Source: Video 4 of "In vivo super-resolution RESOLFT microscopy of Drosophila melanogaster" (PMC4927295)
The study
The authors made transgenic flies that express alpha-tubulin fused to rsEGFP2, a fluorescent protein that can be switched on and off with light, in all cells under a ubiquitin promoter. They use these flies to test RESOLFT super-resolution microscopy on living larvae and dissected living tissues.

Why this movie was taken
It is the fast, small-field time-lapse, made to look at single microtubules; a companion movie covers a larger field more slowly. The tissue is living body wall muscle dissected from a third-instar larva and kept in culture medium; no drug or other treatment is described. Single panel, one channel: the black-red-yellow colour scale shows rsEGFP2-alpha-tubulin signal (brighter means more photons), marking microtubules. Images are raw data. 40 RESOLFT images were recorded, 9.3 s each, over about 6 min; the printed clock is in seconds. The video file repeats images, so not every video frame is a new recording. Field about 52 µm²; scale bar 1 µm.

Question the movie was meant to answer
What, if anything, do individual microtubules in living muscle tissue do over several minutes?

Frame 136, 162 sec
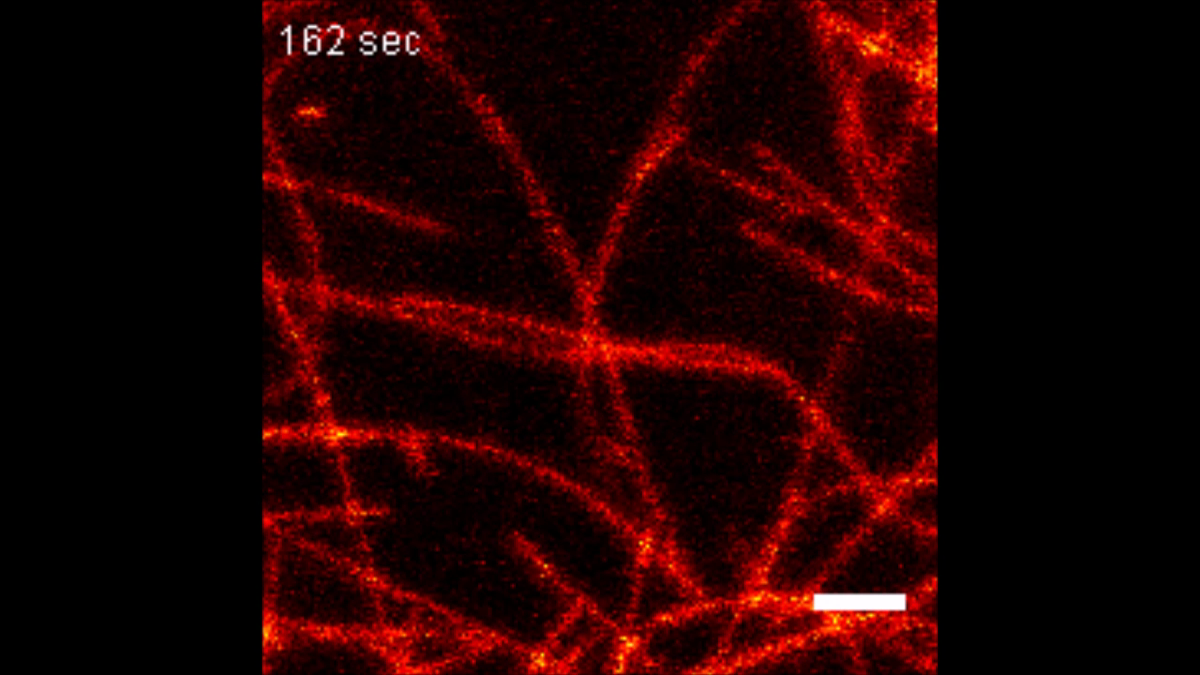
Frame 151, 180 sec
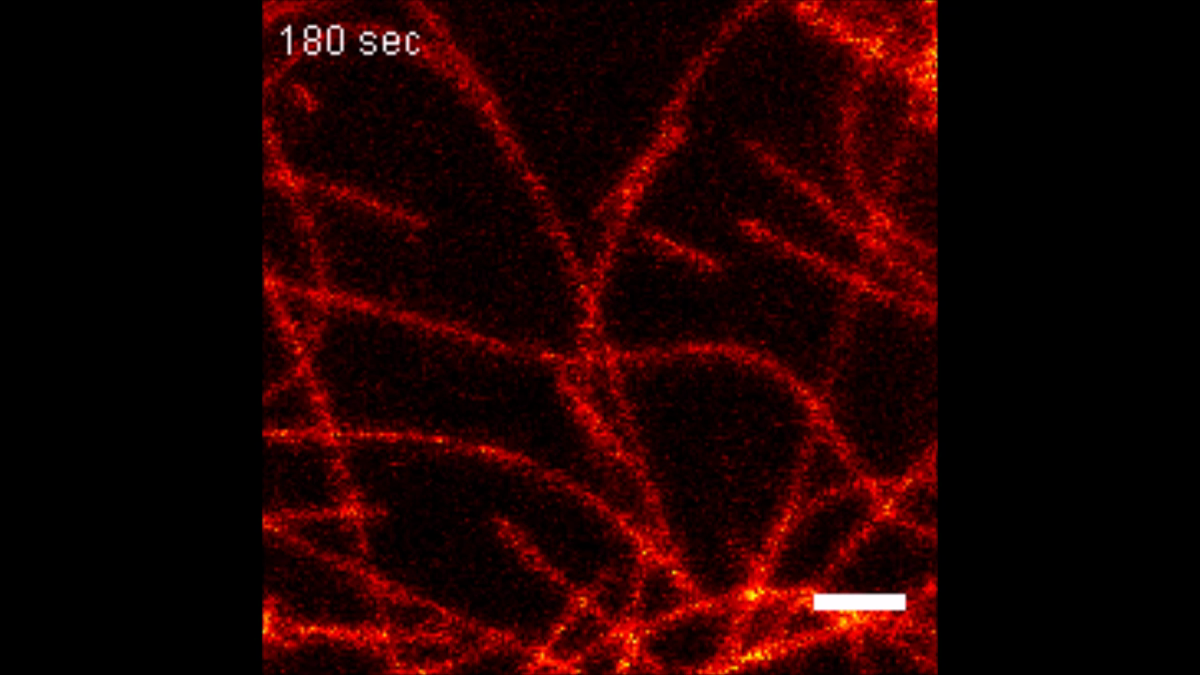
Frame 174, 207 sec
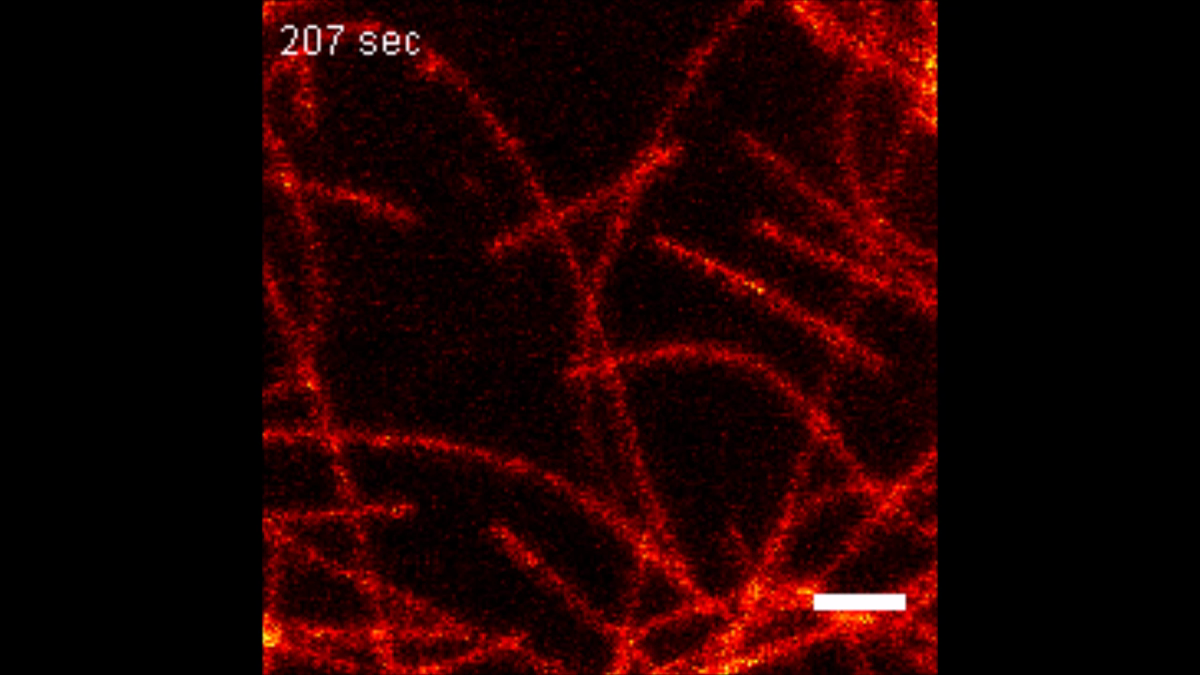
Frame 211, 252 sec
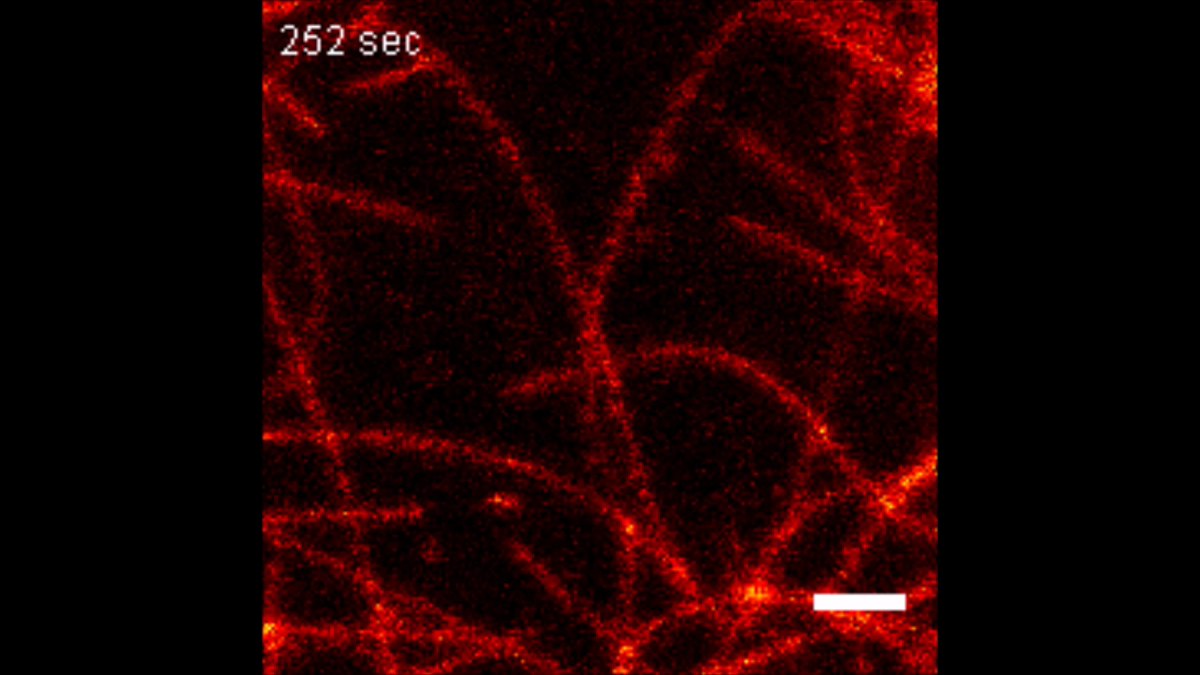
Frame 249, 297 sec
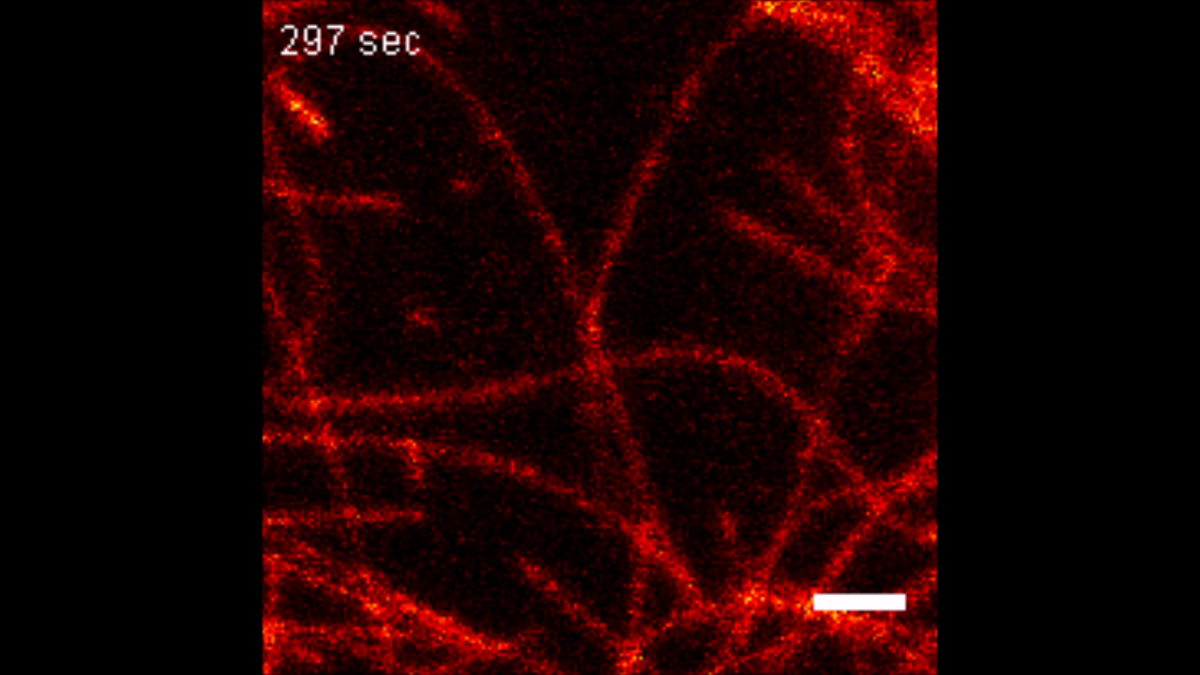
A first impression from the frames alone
The stub swings before regrowth, and the new track follows the swung direction. Seen: the first two collapses leave a stub well past the V's crossing, and regrowth roughly repeats the old upward-left course, landing only slightly lower at the field edge. The third collapse goes back almost to the crossing. Between 198 and 207 s the short end tips downward, and the arc right of the crossing relaxes into a rounder dome. Growth from about 234 s then continues along this tilt and reaches the edge more than 1 µm from the former course, close to the lower arc. Inference: the filament is held under bending stress. The distant left part, or the length past the crossing, fixes its heading. A deep catastrophe releases the stress, so shrinkage depth decides whether the muscle rebuilds the same track or explores a new one. The notes report the new path but not that the stub rotates first, nor a link to collapse depth.

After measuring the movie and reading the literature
Shortened microtubule swings, then regrows along new heading
In living fly muscle, one microtubule once shrank back almost to where it crosses another, its short free end swung about 20 degrees within one 9-second image, and about 40 seconds later it regrew along the new direction, ending 1.2 micrometres from its old path.

One microtubule runs across the base of a V formed by two others. To the right it bends over as an arc; to the left its free end grows and collapses. The cause of what follows cannot be tested in this movie: there is no cutting, no label for motors or linkers, no depth, and only one deep collapse.

What is seen: the file contains 40 distinct images, and I traced the filament through them, leaving out those with neighbours or failed traces. Collapses one and two stopped 1.26 and 1.33 um beyond the crossing; the stub kept its heading and regrowth nearly followed the old course, reaching the field edge 0.23 um lower. The third went through 1.68 and 0.94 to 0.47 um. At 0.94 um the old angle was still there. One image later the stub had swung: -6.6 degrees before, +14.1 after, no overlap, and two other methods agree. It paused about 37 s, then grew along the new heading, meeting the edge 1.2 um from its former course. Drift is about ten times too small. The 'rounder dome' is weak: the apex did not move and the slopes overlap.

What it may mean: a free micrometre of microtubule should straighten in milliseconds, so a bend kept at 0.94 um implies attachment, strong friction or a curved lattice. Shrinking past the hold and straightening onto the arc's tangent is the simplest account, since stub and arc are nearly collinear afterwards. It is inference. Against it, the crossing had already shifted at 177-186 s, so an unseen pull is possible. A companion filament was gone two images before the swing, which argues against its loss as trigger.

The rule that depth decides the track rests on one deep and two shallow collapses of one microtubule. Of three other free stubs, two held their heading in all 40 images without reliably becoming as short, and one tilted but came back while still short. Shortness alone therefore does not fix a new path. Video 3 is too slow to help.

The source paper mentions growth and shrinkage only; its figure of this movie stops at 158 s, and the supplements add nothing. Kent and colleagues already showed that tips with under about 1 um beyond a pinning point rotate, and that growth keeps the new direction. What is left as new is one example in which catastrophe precedes the re-aiming: a well-resolved new case of a known kind.

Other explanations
1. Active local push or pull on the stub, shortening coincidental (about 25%). For: the crossing shifted 6-7 px by 177-186 s, a filament bent down the left of the stem then, and a companion MT lay alongside at 84-177 s; stub A tilted and reverted with no large shrinkage. Against: the bent filament and companion were gone by 195 s, while the stub kept its old angle at 195 and 205 s. Not excluded.
2. Loss of the companion released it (about 8%). Against: the same timing; the same angle existed at 0-74 s without a companion.
3. Curved lattice turning about its axis, or tilt in depth (about 7%). Not testable in one optical plane.
4. A different filament takes over (about 3%). Against: stub stays joined to a continuous arc in traced images.
5. Drift, bleaching, repeated frames or noise (under 2%). Drift is about ten times too small; three angle methods agree; the same search on stubs B and D gives SD about 4 deg and no lasting reversal.

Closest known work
PMC4790857 (Kent 2016, opened). Same: in LLC-PK1 cells a bend close to a growing end turns the tip and growth keeps the new direction; in their simulations overhangs under about 1 um past a pinning point turn quickly, longer ones are held by lateral friction. Differs: there the tip is growing and a dynein-driven bend forms near it; here a catastrophe makes the overhang short, the stub swings, waits, then grows, in fly muscle. Left as new: one example of shrinkage, rather than bend formation, preceding the re-aiming. Their non-growing short overhangs tended to swing back after release; this one did not for about 37 s.
PMC11697242 and PMC3187798 (MT curvature and buckling in cells): seen in search, not opened. Ten searches gave no report of a catastrophe-shortened stub re-aiming before rescue; open-licence papers only.

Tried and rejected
A first column-wise trace jumped to the lower arc; replaced by a direction-following trace. Block-wise drift was pulled by moving MTs; whole-image drift used. Control stub A, upper left: 11-21 deg in images 0-32 with the tip 1.6 um or more from the left edge; 4 and 0 deg in images 33-34 (1.4-1.5 um); back to 13-18 deg in images 35-39 though still as short. This speaks against shortness alone fixing a new heading. Controls B and D by band tracing failed, because the stubs left the band; redone by segment search: B 42 +/- 4 deg and D -5 +/- 4 deg over 40 images, largest single step 12 deg, no lasting reversal, although B shortened to roughly 0.8-1.2 um by the unreliable a check lengths. Neither retracted to 0.5 um in a reliable image, so the deep-collapse case was not tested in them. The same search finds the main swing. Video 3 too slow.

